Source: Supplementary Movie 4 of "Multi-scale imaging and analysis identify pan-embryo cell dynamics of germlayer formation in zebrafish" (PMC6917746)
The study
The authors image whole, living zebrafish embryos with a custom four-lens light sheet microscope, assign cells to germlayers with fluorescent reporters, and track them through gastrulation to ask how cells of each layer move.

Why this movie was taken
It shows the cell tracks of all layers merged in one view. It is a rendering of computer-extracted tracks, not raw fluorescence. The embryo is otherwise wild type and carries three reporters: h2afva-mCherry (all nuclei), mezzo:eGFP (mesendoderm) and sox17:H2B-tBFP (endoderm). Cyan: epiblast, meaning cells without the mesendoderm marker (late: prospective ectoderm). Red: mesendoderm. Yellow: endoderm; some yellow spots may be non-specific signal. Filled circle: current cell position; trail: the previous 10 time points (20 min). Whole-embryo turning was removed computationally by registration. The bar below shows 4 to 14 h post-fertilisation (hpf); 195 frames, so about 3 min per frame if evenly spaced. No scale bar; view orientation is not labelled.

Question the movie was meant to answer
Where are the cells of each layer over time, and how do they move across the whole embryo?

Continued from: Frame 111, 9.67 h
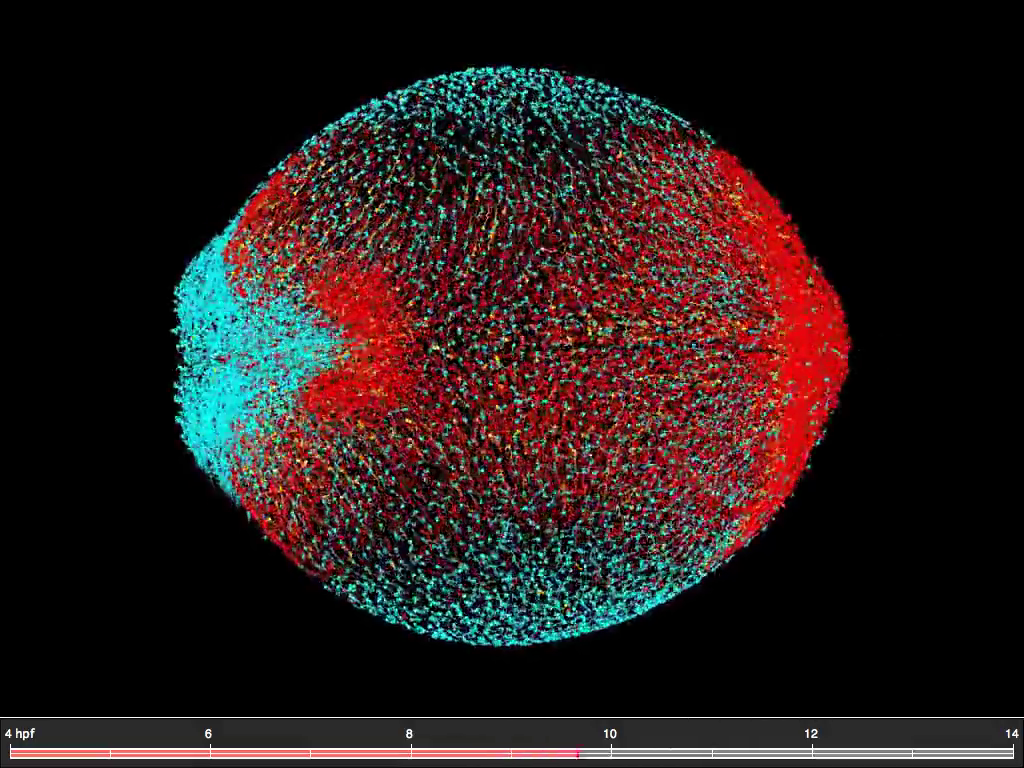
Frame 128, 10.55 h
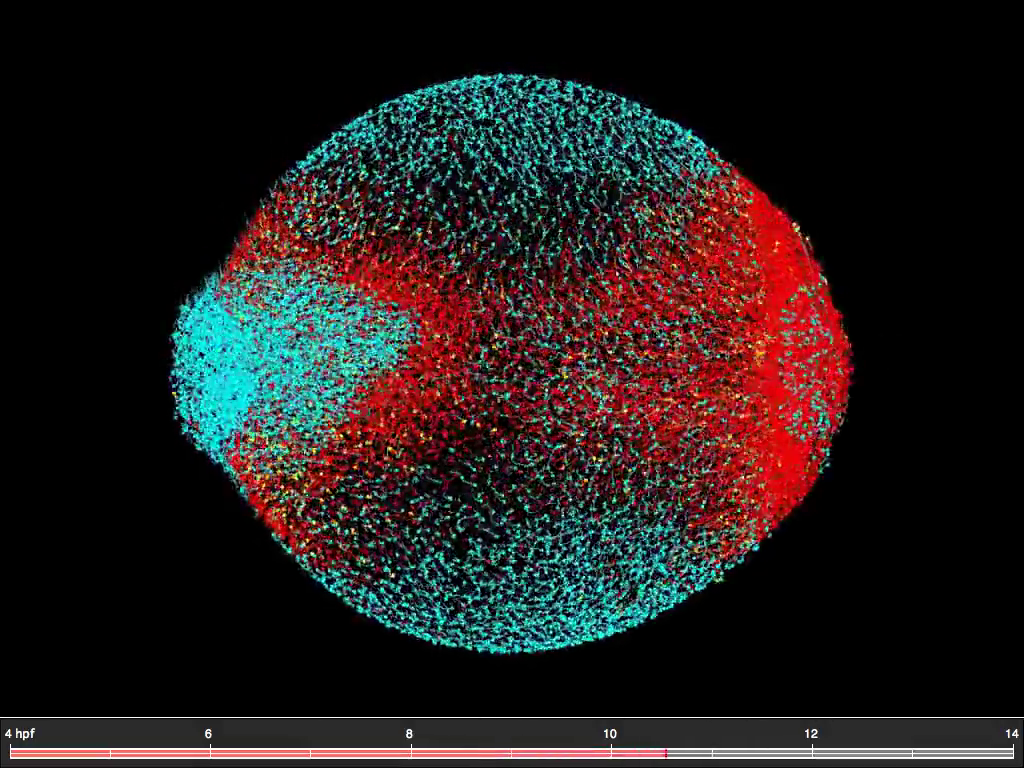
The anterior neural plate is now probably pushing forward as a broad tongue over the head mesendoderm. The mezzo-negative wedge advances steadily and widens, and the visible prechordal crescent moves ahead of it but thins into a V, its arms extending back along the wedge's sides. Much of the V's hollow is covering: the separated tracks still show dense mesendoderm beneath the wedge, though somewhat thinner than ahead of it. This fits polster cells at the front and underside of the future brain. Outside the V, the paired neural mounds draw into one narrower mass, losing the midline notch, as continued dorsal convergence would produce.

Trunk mesendoderm has converged strongly. The mid-embryo field is less than half as wide as at 9.0 h, and both flanks are almost free of it, with trails leading inward, so cells have mainly moved to the midline rather than simply lost mezzo. The remaining strip is probably on the far, dorsal side, seen through the thin near face, where trails shorten.

From about 10.08 h, a mezzo-negative patch opens within the dense mesendoderm at the opposite end and enlarges. Zebrafish reach bud stage around 10 h, so this is probably ectoderm or enveloping layer over the closing margin and forming tailbud. Sox17-labelled tracks now form two groups, one around the head wedge and one near the tail, plausibly anterior and posterior endoderm.

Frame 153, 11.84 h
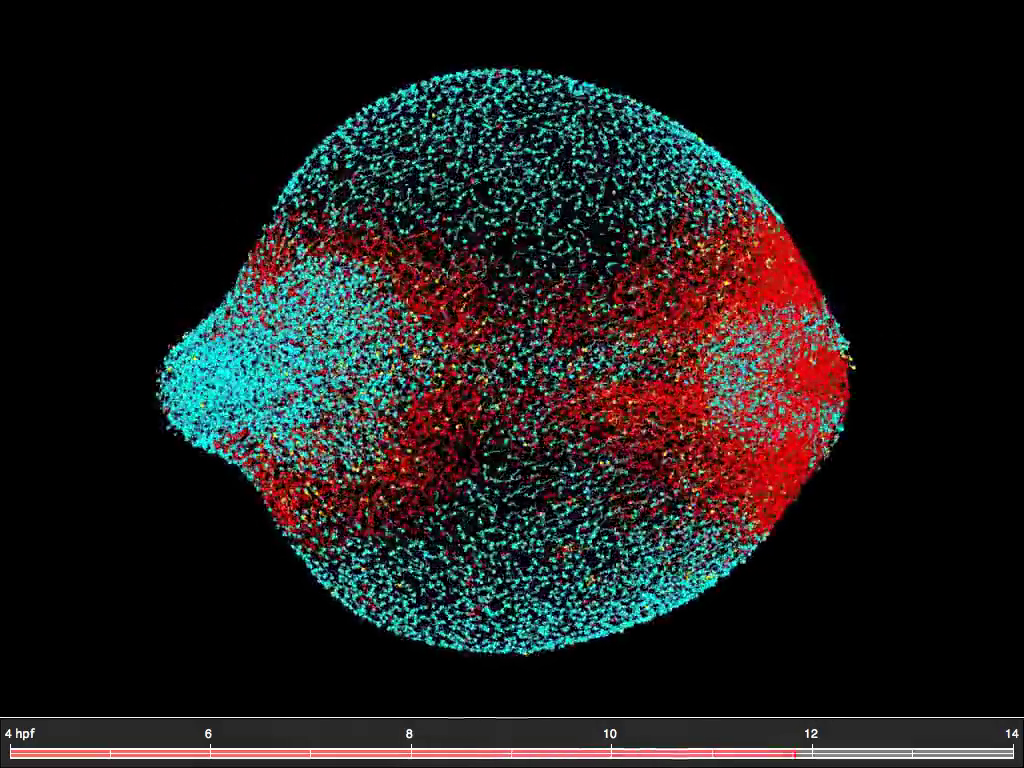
The anterior neural plate is probably narrowing into a neural keel behind while widening in front. The neural mass at the dorsal outline draws into a steadily more prominent, tapered ridge, as neural convergence and infolding would produce. Ahead of it, the pointed wedge blunts by about 11.2 h and rounds into a broad bulb by 11.84 h, plausibly forebrain with the eye field.

The prechordal V appears to thin and part into two side patches, but mesendoderm continues between them beneath the bulb: in the separated tracks it is about as dense under the bulb as just ahead of it. The overlying brain therefore creates most of the gap. Head mesendoderm is nonetheless genuinely sparser than at 10.55 h, as cells spread out or the reporter fades.

At the opposite end, the mezzo-negative patch enlarges toward the head while dense mesendoderm remains beyond and beside it, consistent with ectoderm covering a growing tailbud. A mesendoderm strip persists between head and tail, with a mezzo-poor midline beginning to show. It is dorsal tissue showing through the sparse near face, since the paper's axial section has essentially no mesendoderm on the ventral side between head and tail. Trails shorten around the head, so migration there is slowing, and sox17-labelled tracks beside it become fewer.

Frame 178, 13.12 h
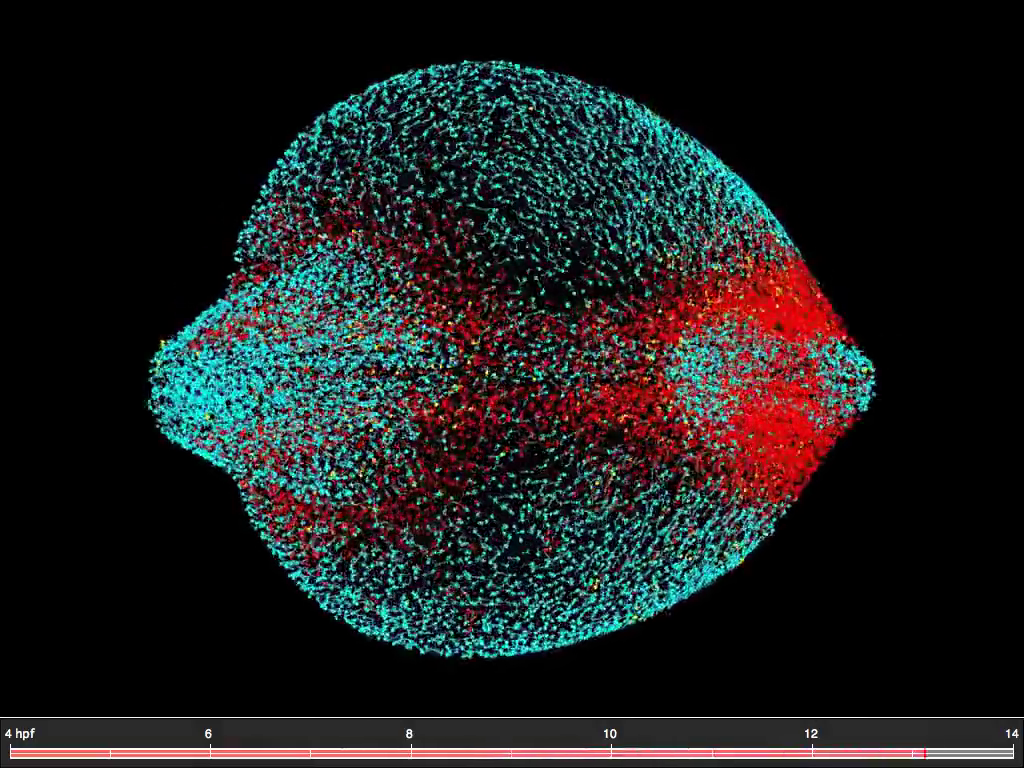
The posterior body is converging onto the midline and lengthening, so neural tissue now probably forms a ridge at the tail end as it did behind the head. At 11.84 h, two mezzo-negative patches flank mesendoderm at the posterior outline; they approach each other through 12.45 h and merge into a compact cap by 12.9 h, as the outline sharpens into a cone. The dense mesendoderm on either side also draws inward, as converging presomitic mesoderm would. The nearer mezzo-negative patch edges toward the head and becomes more compact, separated from the cap by mesendoderm; it could be ectoderm over the tailbud.

Between head and tail, mesendoderm gathers into two strips beside a mezzo-poor midline, plausibly paraxial mesoderm on the far, dorsal side, seen through the sparse ventral face.

The head bulb loosens and appears faintly two-lobed, perhaps early optic vesicles, while mesendoderm beside it thins. Trails lengthen across much of the embryo at 13.12 h, so residual rotation may contribute alongside cell movement.

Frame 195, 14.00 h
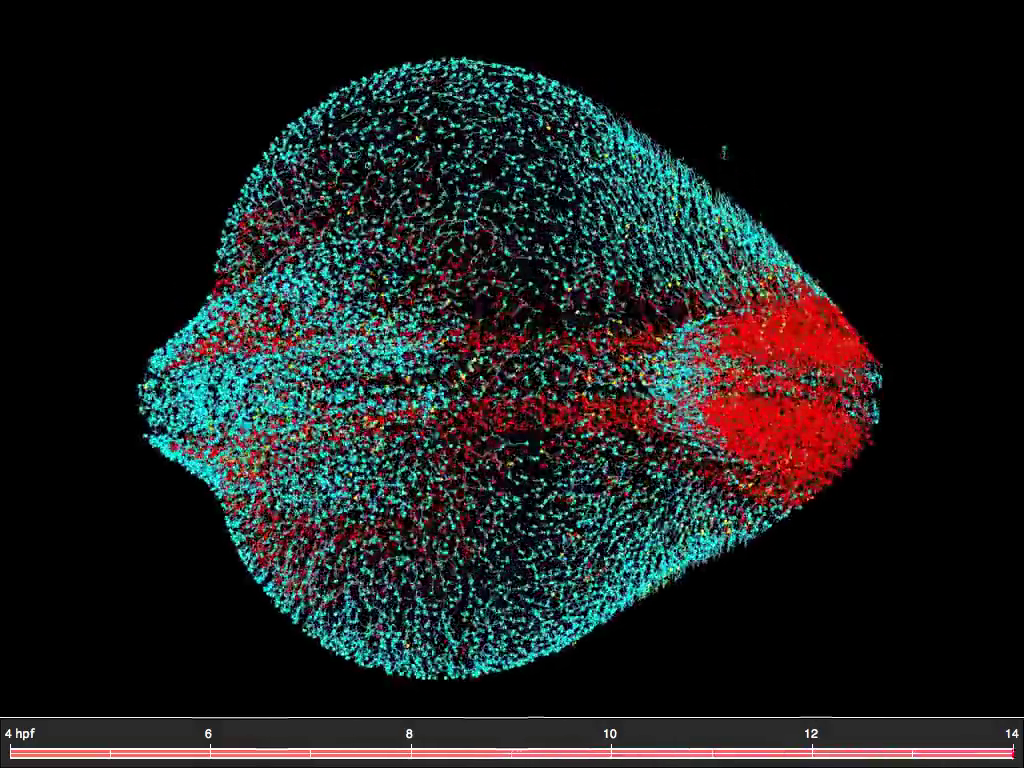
The posterior body is narrowing from both sides, and its mesendoderm is resolving into left and right halves. Epiblast trails along both posterior flanks project outside the outline while the cells lie within it, so both flanks have moved inward, and the outline straightens from a convex curve to a cone. Residual rotation alone would not bring both sides in together, which supports real convergence.

By 14 h, mezzo-positive cells form two dense masses beside a thin, mezzo-poor midline, continuing forward as narrower parallel strips. This fits presomitic mesoderm flanking the neural tube and notochord, with older paraxial mesoderm ahead; somite boundaries are not resolved. The mezzo-negative posterior cap shrinks from about 13.6 h, perhaps as neural tissue narrows or turns out of view.

In the head, mezzo-negative cells loosen into lengthwise streaks with mesendoderm alongside, so the two lobes I tentatively called optic vesicles remain unconfirmed. Sox17-labelled tracks stay too scattered to trace a gut rudiment.

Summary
Nodal from the zebrafish margin is known to induce mesendoderm, which internalises and migrates while epiboly spreads the epiblast over the yolk and convergence gathers cells dorsally. At 4.0 h nearly all cells are mezzo-negative, with a few positive cells on one flank; by 5.13 h mezzo marks most of the visible margin. From about 6 h mesendoderm lies beneath epiblast near the margin. Between 6.5 and 8.2 h the margin sweeps over the far side of the yolk, led from the early-expressing flank, while the animal pole stays covered by epiblast alone. From 9.0 h that flank behaves as dorsal: a compact mesendoderm cluster, probably prechordal plate, moves toward the animal pole, followed and then overlain by converging neural ectoderm. Between 9.0 and 10.55 h trunk mesendoderm converges to less than half its width, and dense mesendoderm marks the future tail. By 14.0 h the posterior body has narrowed to a cone, with paired mesendoderm masses, probably presomitic mesoderm, and thinner strips leading toward the head.

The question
The movie answers this largely for epiblast and mesendoderm. Mesendoderm arises at the margin (5.13 h), closes over the yolk with it (6.84–8.33 h), and gathers with the epiblast into a head-to-tail axis (9.00–10.55 h) that narrows posteriorly (13.12–14.00 h). Endoderm is answered only in outline, since mesendoderm masks it: sox17-labelled tracks run ahead with the dorsal margin from about 6.3 h, spread along both flanks by 7.35 h, turn toward the midline from about 8.3 h and form head and tail groups by 10.55 h. Some are probably forerunner cells or non-specific signal. The main limit is that near and far faces and inner and outer layers are superimposed, so filling of the disc is not spreading under the animal cap, and gaps in mesendoderm can be cover. Residual rotation limits reading of trails around 7.5–8.3 h.

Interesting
1. Mezzo appears first on the flank that later bears the prechordal cluster, about two hours before a shield-like cluster. Nodal signalling may reveal dorsal early. Confidence is moderate, because few cells are involved. Backtracking prechordal cells and imaging nuclear β-catenin or phospho-Smad2 would test it.

2. Mezzo-negative cells notch the prechordal cluster from behind (9.2–9.67 h), yet mesendoderm stays as dense beneath the notch as ahead of it. The neural plate seems to ride forward over the polster rather than push it apart. Confidence that this is overlap is high; whether one tissue drags the other is open. Depth-resolved velocities of the two layers, and laser ablation of either tissue, would test it.

3. Mezzo-labelled cells stay dense at the tail but thin out in the head and flanks (10.55–14.00 h). Dorsal convergence explains most of the flank loss and overlying brain part of the head loss, but the remaining head thinning may mean spreading, reporter fading, or renewed mezzo expression only at the tail. Confidence in the pattern is high, in its remaining cause low. Counting tracks by fate, photoconverting mesendoderm and staining mezzo mRNA would distinguish them.

